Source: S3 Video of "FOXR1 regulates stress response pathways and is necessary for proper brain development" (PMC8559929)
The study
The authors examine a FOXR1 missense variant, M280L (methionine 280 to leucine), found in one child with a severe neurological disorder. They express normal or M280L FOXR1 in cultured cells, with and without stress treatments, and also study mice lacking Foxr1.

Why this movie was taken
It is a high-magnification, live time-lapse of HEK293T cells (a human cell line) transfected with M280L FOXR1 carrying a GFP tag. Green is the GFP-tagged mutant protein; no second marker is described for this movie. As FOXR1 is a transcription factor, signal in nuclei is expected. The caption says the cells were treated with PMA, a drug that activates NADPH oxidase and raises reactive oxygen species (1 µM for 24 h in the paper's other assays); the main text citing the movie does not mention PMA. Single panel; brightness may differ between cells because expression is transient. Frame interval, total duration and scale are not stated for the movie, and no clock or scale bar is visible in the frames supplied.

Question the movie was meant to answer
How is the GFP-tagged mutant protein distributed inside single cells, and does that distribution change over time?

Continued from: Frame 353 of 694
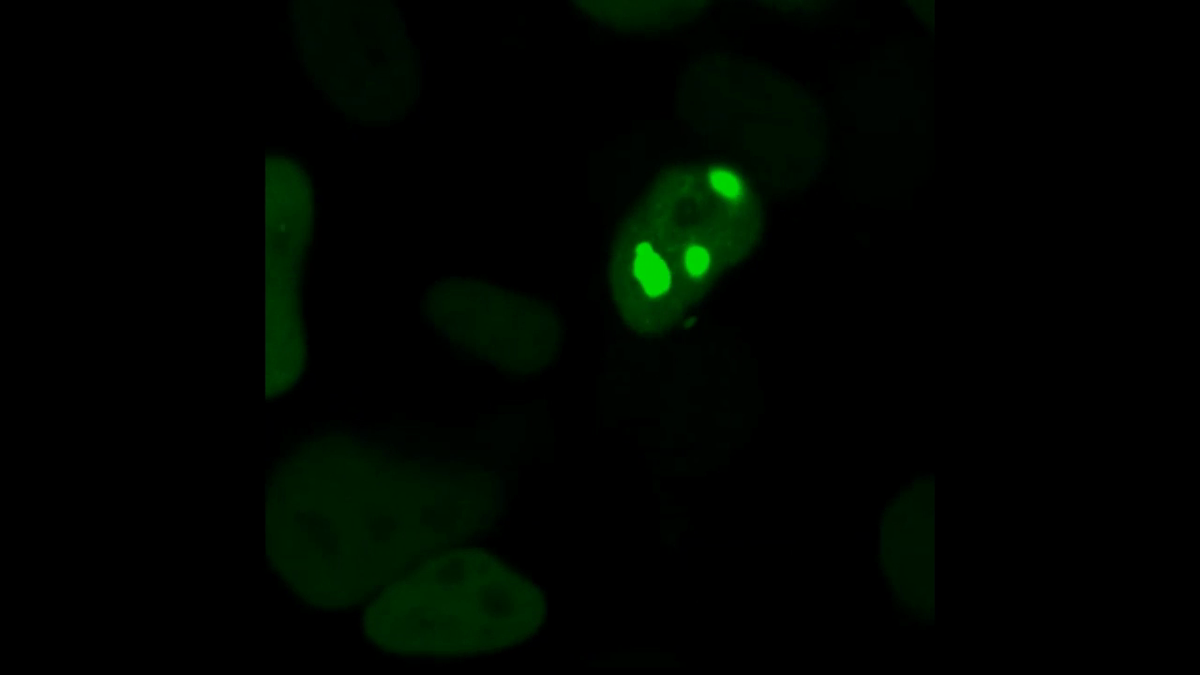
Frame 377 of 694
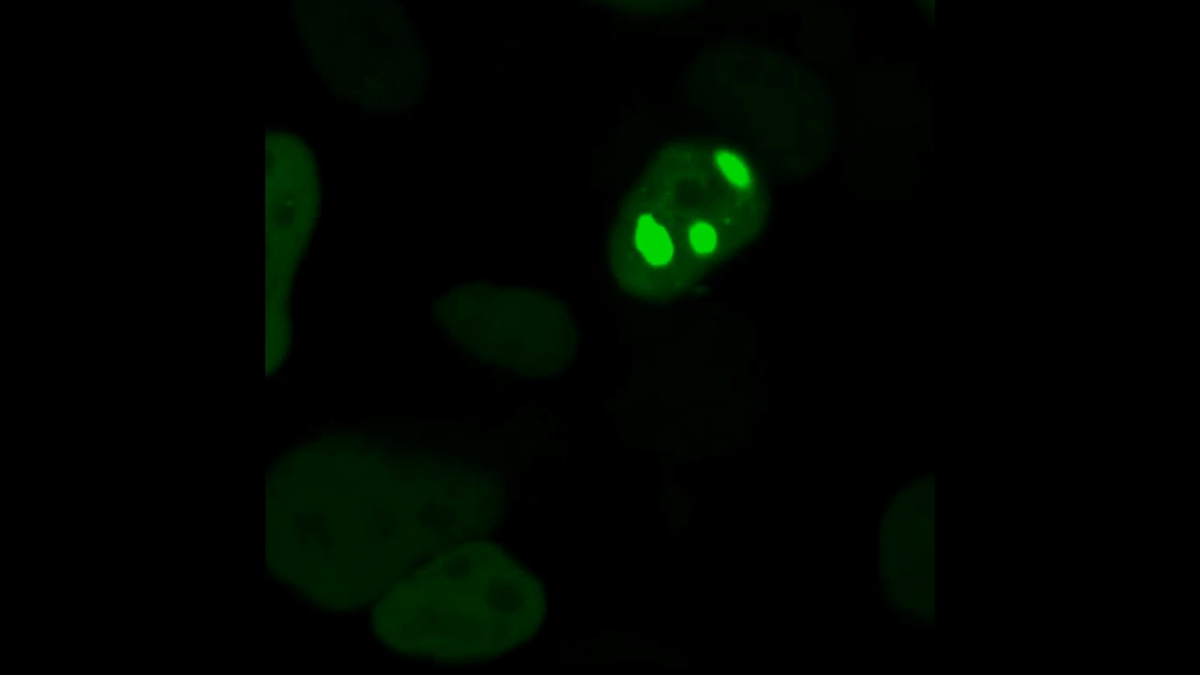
The brightest nucleus continues rounding up. In one recorded step it becomes slightly shorter and fuller, with the shallow dent in its flank nearly gone, as if residual squeezing were easing.

The joined FOXR1 M280L bodies have blended further: the small knob is now a blunt shoulder on a smoother mass of unchanged overall size. This strengthens the case for lasting contact and favours slow, gel-like coalescence over simple sticking, although turning or saturated signal could also hide the notch between them. The tip body, however, becomes longer along the nuclear edge. Surface tension alone would not do that, so it may be pressed against the envelope or turning into view.

Tiny granules appear near the middle body while the speck outside the nucleus fades, probably a focus change rather than assembly and loss. The signal-poor pocket persists. The fainter nuclei shift and reshape without forming large bodies; the one at the field edge reveals a clearer pocket with fine specks.

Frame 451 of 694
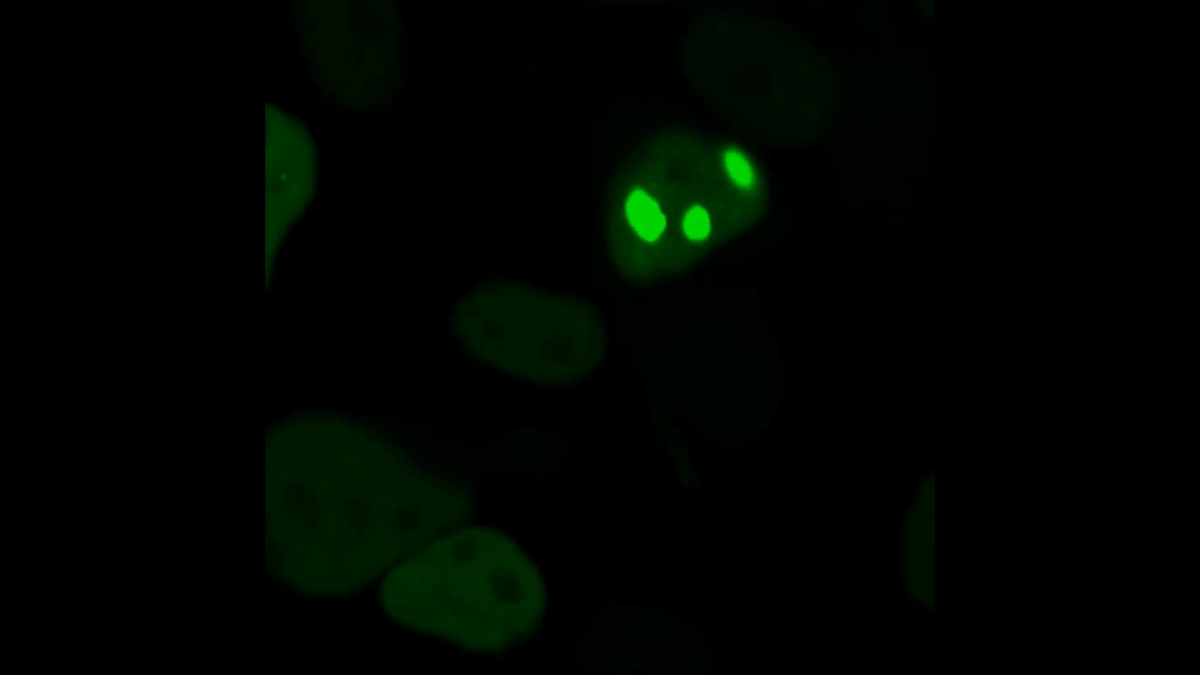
The mutant FOXR1 stays nuclear, but its diffuse pool keeps thinning while its joined bodies blend further. The pool drops by nearly a fifth as the nuclear outline also shrinks slightly, and several fainter nuclei hold steady or brighten, so general bleaching does not explain it. The large bodies keep nearly the same outline area; protein may be packing into them, where saturated signal would hide it, or the soluble mutant may be degraded.

Over three small recorded steps the brightest nucleus stops rounding up and becomes a blunt triangle with a flattened flank. The cytoskeleton or unlabelled neighbours may be pressing on it again. The knob on the joined body persists as a pointed shoulder, then broadens and is absorbed into a nearly smooth egg of similar overall size. That supports slow, gel-like coalescence of existing material, though a turning aggregate could hide the knob. The three large bodies keep nearly the same spacing while the nucleus deforms, so they may sit in chromatin that restrains their movement.

The tip body narrows and its ends blur as granules fade and the signal-poor pocket loses contrast. This suggests some tilt or defocus, so I would put little weight on its earlier lengthening.

The fainter nuclei still form no large bodies; the one below the brightest nucleus now shows signal-poor pockets, probably protein-excluding nucleoli entering focus.

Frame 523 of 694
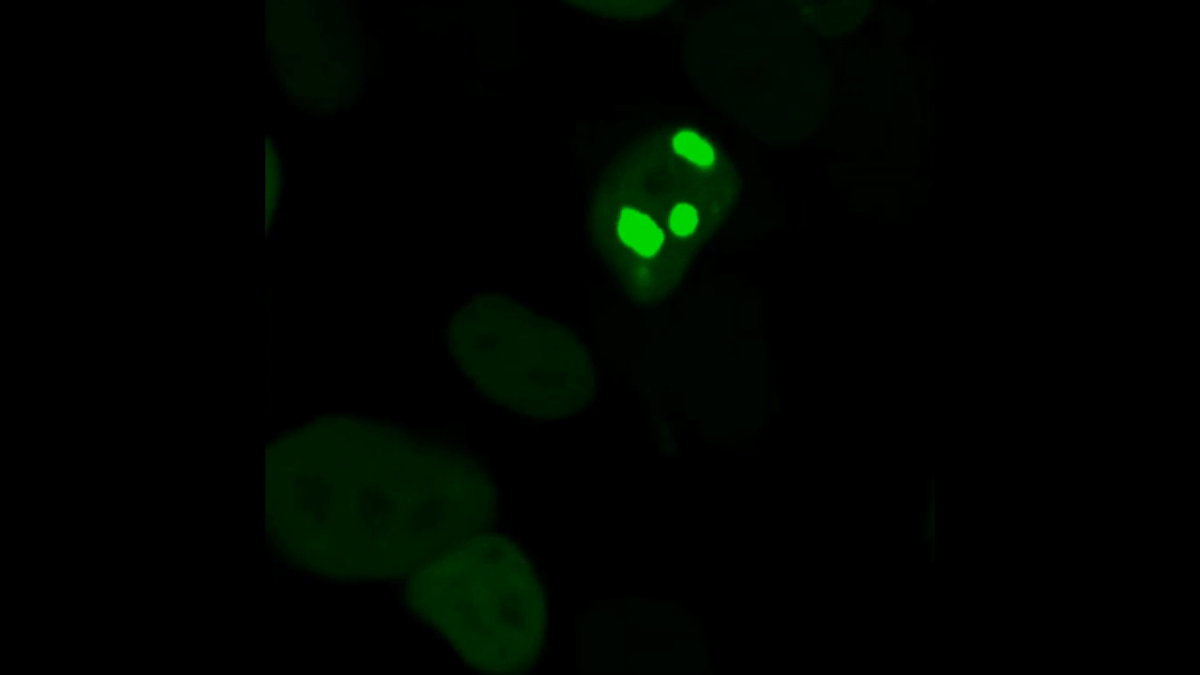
The brightest nucleus rotates by roughly a quarter to a third of a right angle, carrying its FOXR1 M280L bodies with it. Nearly all of the turn comes in the last two recorded steps, and the tip body swings from the flank to the top. Since the faint nucleus beside it tilts the opposite way, this is not simply the field turning; cytoskeletal forces on the nuclear envelope are the likely cause. The three bodies keep the same order and much the same spacing, though the middle and lower ones draw somewhat closer, so surrounding chromatin may restrain them without fixing them.

The nucleus also loses its triangular form and tapers into a teardrop. The joined body stays single but regains corners, so its near-smooth egg was not a stable rounded state; a stiff lump turning or a gel being squeezed both fit. The tip body looks about half larger in outline while the diffuse pool barely falls further. Its edges sharpen too, so turning and refocusing probably account for much of this, though growth is possible. The hazy patch at the tapered end may likewise be entering focus.

Fainter nuclei reshape but remain largely diffuse; one entering the field contains small bright specks.

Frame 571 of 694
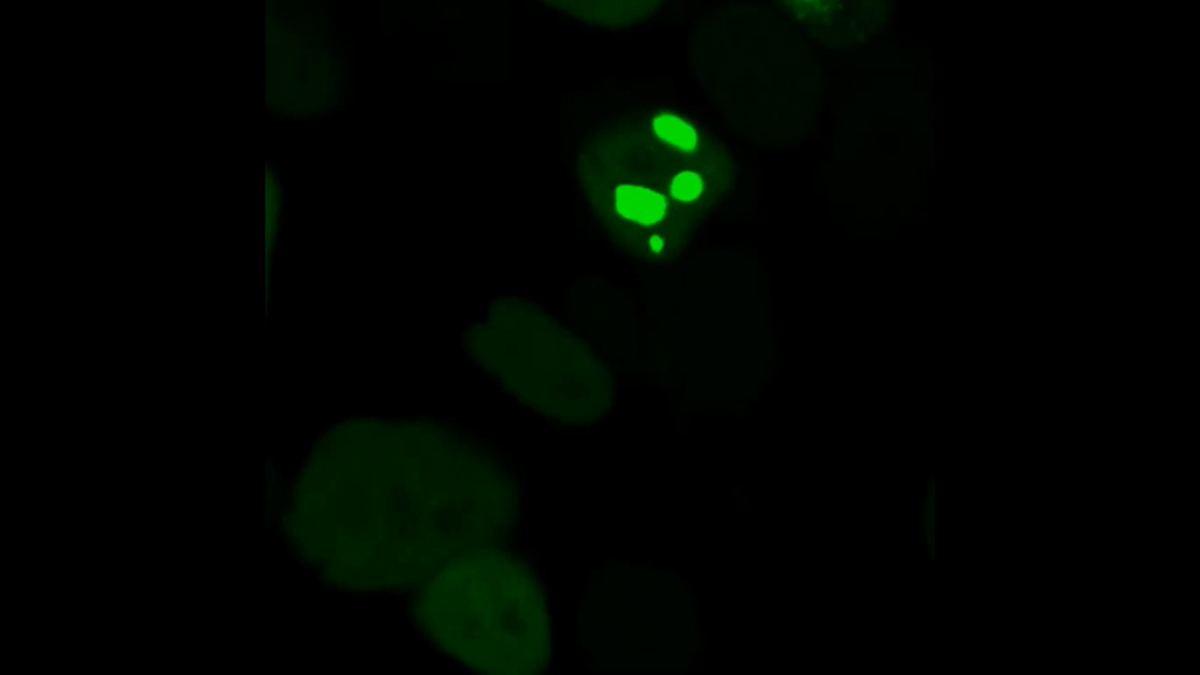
The brightest nucleus shortens and draws in its tapered end, turning from a teardrop into a blunter, rounder form about a sixth shorter. It does this over two recorded steps, probably as cytoskeletal load eases, although tilt may add to it. The rotation carries on in the first step and then partly reverses. The tip FOXR1 M280L body comes about a fifth closer to both larger bodies below it, whereas those two do not approach centre to centre. The bodies therefore seem held in a deformable interior that is compressed mainly along one axis, rather than kept at fixed distances.

The hazy patch at the tapered end sharpens in the first step into a small fourth body, then looks larger and rounder. Since signal was already there, refocusing is likelier than new assembly, though some growth is possible. The joined body turns and becomes blocky, so it still does not settle into a sphere, favouring stiff or gel-like material.

The neighbouring faint nucleus stays diffuse while developing a deep notch. At the field edge, another cell shows a cluster of fine granules, which may simply be entering view.

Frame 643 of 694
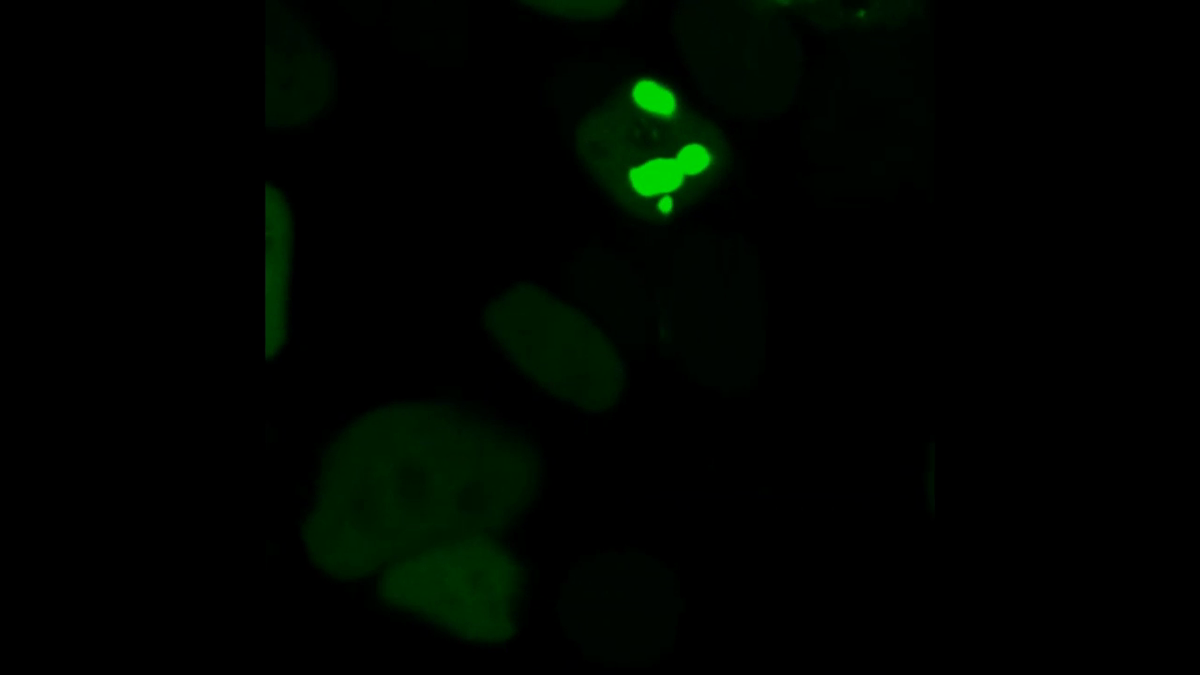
The mutant FOXR1 in the brightest nucleus now gathers into a larger connected mass. The middle body approaches the lower one in small steps until only a thin dark gap remains, then the two join through a broad neck in the last recorded step. Early coalescence of soft, gel-like material fits, but sticking, overlap in depth or a gap hidden by saturated signal are possible, as both lobes keep their outlines.

The nucleus becomes a compact diamond as its lower end draws up, which probably pressed the bodies together. The small body also moves close to the lower one, nearly touching it in the middle of the interval, yet remains distinguishable. Meanwhile the middle body moves slightly farther from the tip body, so the interior deforms unevenly or rotates in depth.

Specks sharpening in the signal-poor pocket probably reflect refocusing. The neighbouring faint nucleus loses its notch and another becomes wedge-shaped, while both remain diffuse, so deformation alone does not trigger assembly.

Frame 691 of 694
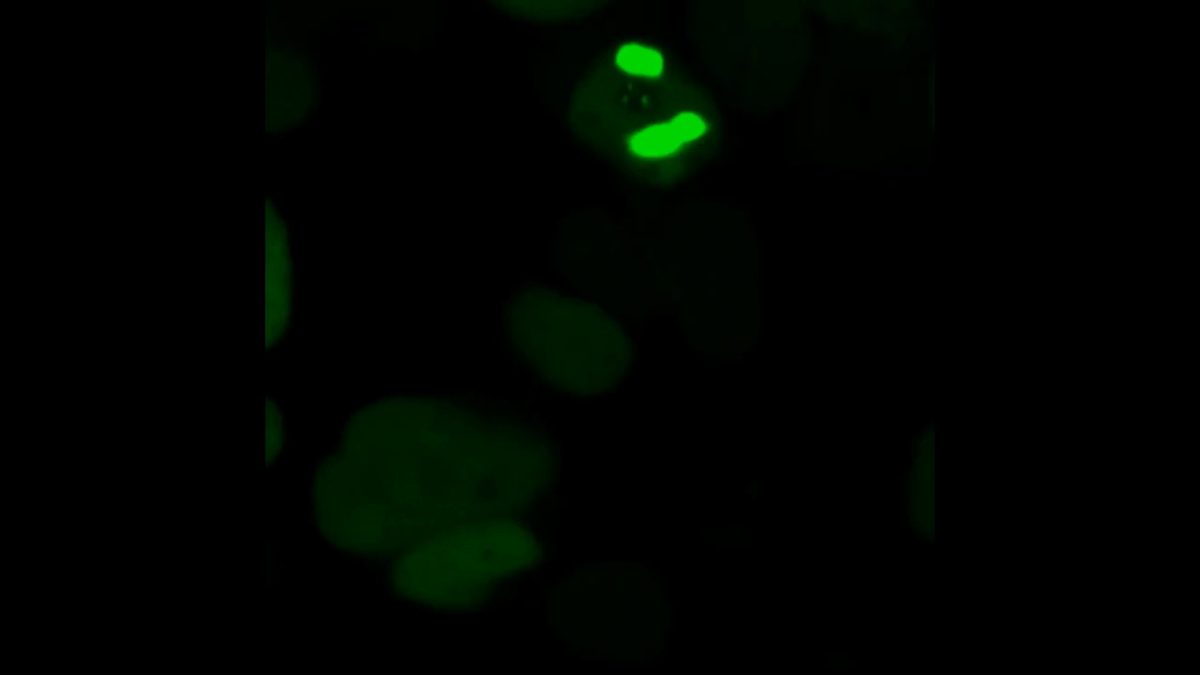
The two large FOXR1 M280L bodies in the brightest nucleus keep merging. The neck between them broadens by about a quarter in the first recorded step and holds that width in the second, when the mass becomes a smoother, bilobed rod with its corners rounded off. The mass also shortens by about a tenth, so the lobes sit slightly closer together. A join that persists and thickens favours true coalescence over overlap in depth and fits slow, gel-like material, though saturated signal and blur could exaggerate the smoothing.

The small body below dims to a patch, then to haze, without joining the mass. The sharpening of three specks in the signal-poor pocket suggests that the nucleus tilted or shifted focus, so dissolution need not be invoked.

The neighbouring faint nucleus shortens, the wedge-shaped one becomes oval and the large one gains an indentation, yet all stay diffuse. Throughout the movie the mutant in the strongest expresser stays apparently nuclear while its large bodies rearrange; the dividing edge cell, filled throughout, was the exception. Without normal FOXR1 or untreated cells here, neither the mutation nor PMA can be named as the cause.

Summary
FOXR1 M280L-GFP sits in HEK293T nuclei as a diffuse pool and, in the strongest expresser, also as large bodies. That nucleus starts as an oval with four bodies (frame 1), elongates and bends (137-233), straightens (257-281), then shortens and rounds (353-451), later rotating (499-547). Cytoskeletal or neighbour forces probably reshape it, and its bodies travel with it. A small body joins the lower one by 329 and is absorbed by 451. The middle body joins that mass at 643, and their neck thickens by 667, leaving two large masses. Slow joining without stable rounding suggests gel-like or sticky material. In other cells, squeezing a nucleus can make its condensates deform and coalesce (PMC11574006), so the compaction here may have helped. The diffuse pool falls by nearly half between 305 and 691. Fainter nuclei stay mostly diffuse with signal-poor pockets, probably nucleoli. The file holds only 30 recorded images, each repeated for about 24 frames, so pauses between jumps are not biology; the true interval is unknown and I cannot give rates.

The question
The movie answers this partly. The mutant appears nuclear in nearly all expressing cells, though no DNA marker confirms it. The exception is a cell at the field edge filled throughout from frame 1; in the wider S2 movie of the same cells its body-filled nucleus loses its boundary and the cell then splits in two, so division, not stress-driven export, probably explains it. The mutant is nearly even in most nuclei (209, 305, 451), but divided between bodies and a diffuse pool in the brightest one, with bodies or granules also in some edge cells (1, 571). In the brightest cell the distribution changes: bodies rearrange and join (329-451, 643-691), and the diffuse share falls. S2 also shows this nucleus only finely granular before this clip, with its large bodies growing later. Tilt, focus and saturated signal limit tracking. Bodies also fill nuclei in the CO2-stress movie (S1), so they are not unique to PMA, and without normal FOXR1 or untreated cells neither mutation nor PMA can be blamed.

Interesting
1. The diffuse pool in the brightest nucleus falls by nearly half (305 to 691) although the nucleus shrinks. Several fainter nuclei hold steady or brighten, although one near the bright nucleus dims by about a quarter. This argues against general bleaching, and the nuclear edge blurs too little for defocus to explain all of it. The bodies may be drawing in soluble mutant, which could reduce what is free to bind DNA. But most of the fall (305-451) comes while body area is flat; the area grows by about a fifth afterwards (451-571). Packing inside saturated bodies or degradation of soluble protein could explain this mismatch. I am moderately confident of the fall, less of recruitment. Test with unsaturated 3D imaging of total signal and photobleaching recovery.

2. Large bodies may need a threshold dose. In S2, most nuclei that acquired bodies were already brighter than nearly all of those that stayed diffuse, with some overlap. Confidence is moderate: signal and treatment time rise together, and overexpression may set the threshold. Test with graded expression of normal, mutant and GFP-only constructs, with and without PMA, plus chaperone and ubiquitin staining.

3. Fine specks lie inside the main signal-poor pocket (257, 619-691). S2 shows such specks in this nucleus before the clip began, so they are not a late arrival and probably come and go with focus. If the pocket is a nucleolus, a little mutant may be held there, as defective newly made proteins are in other cells (PMC6669919). Confidence is low. Test with a live nucleolar marker in 3D.

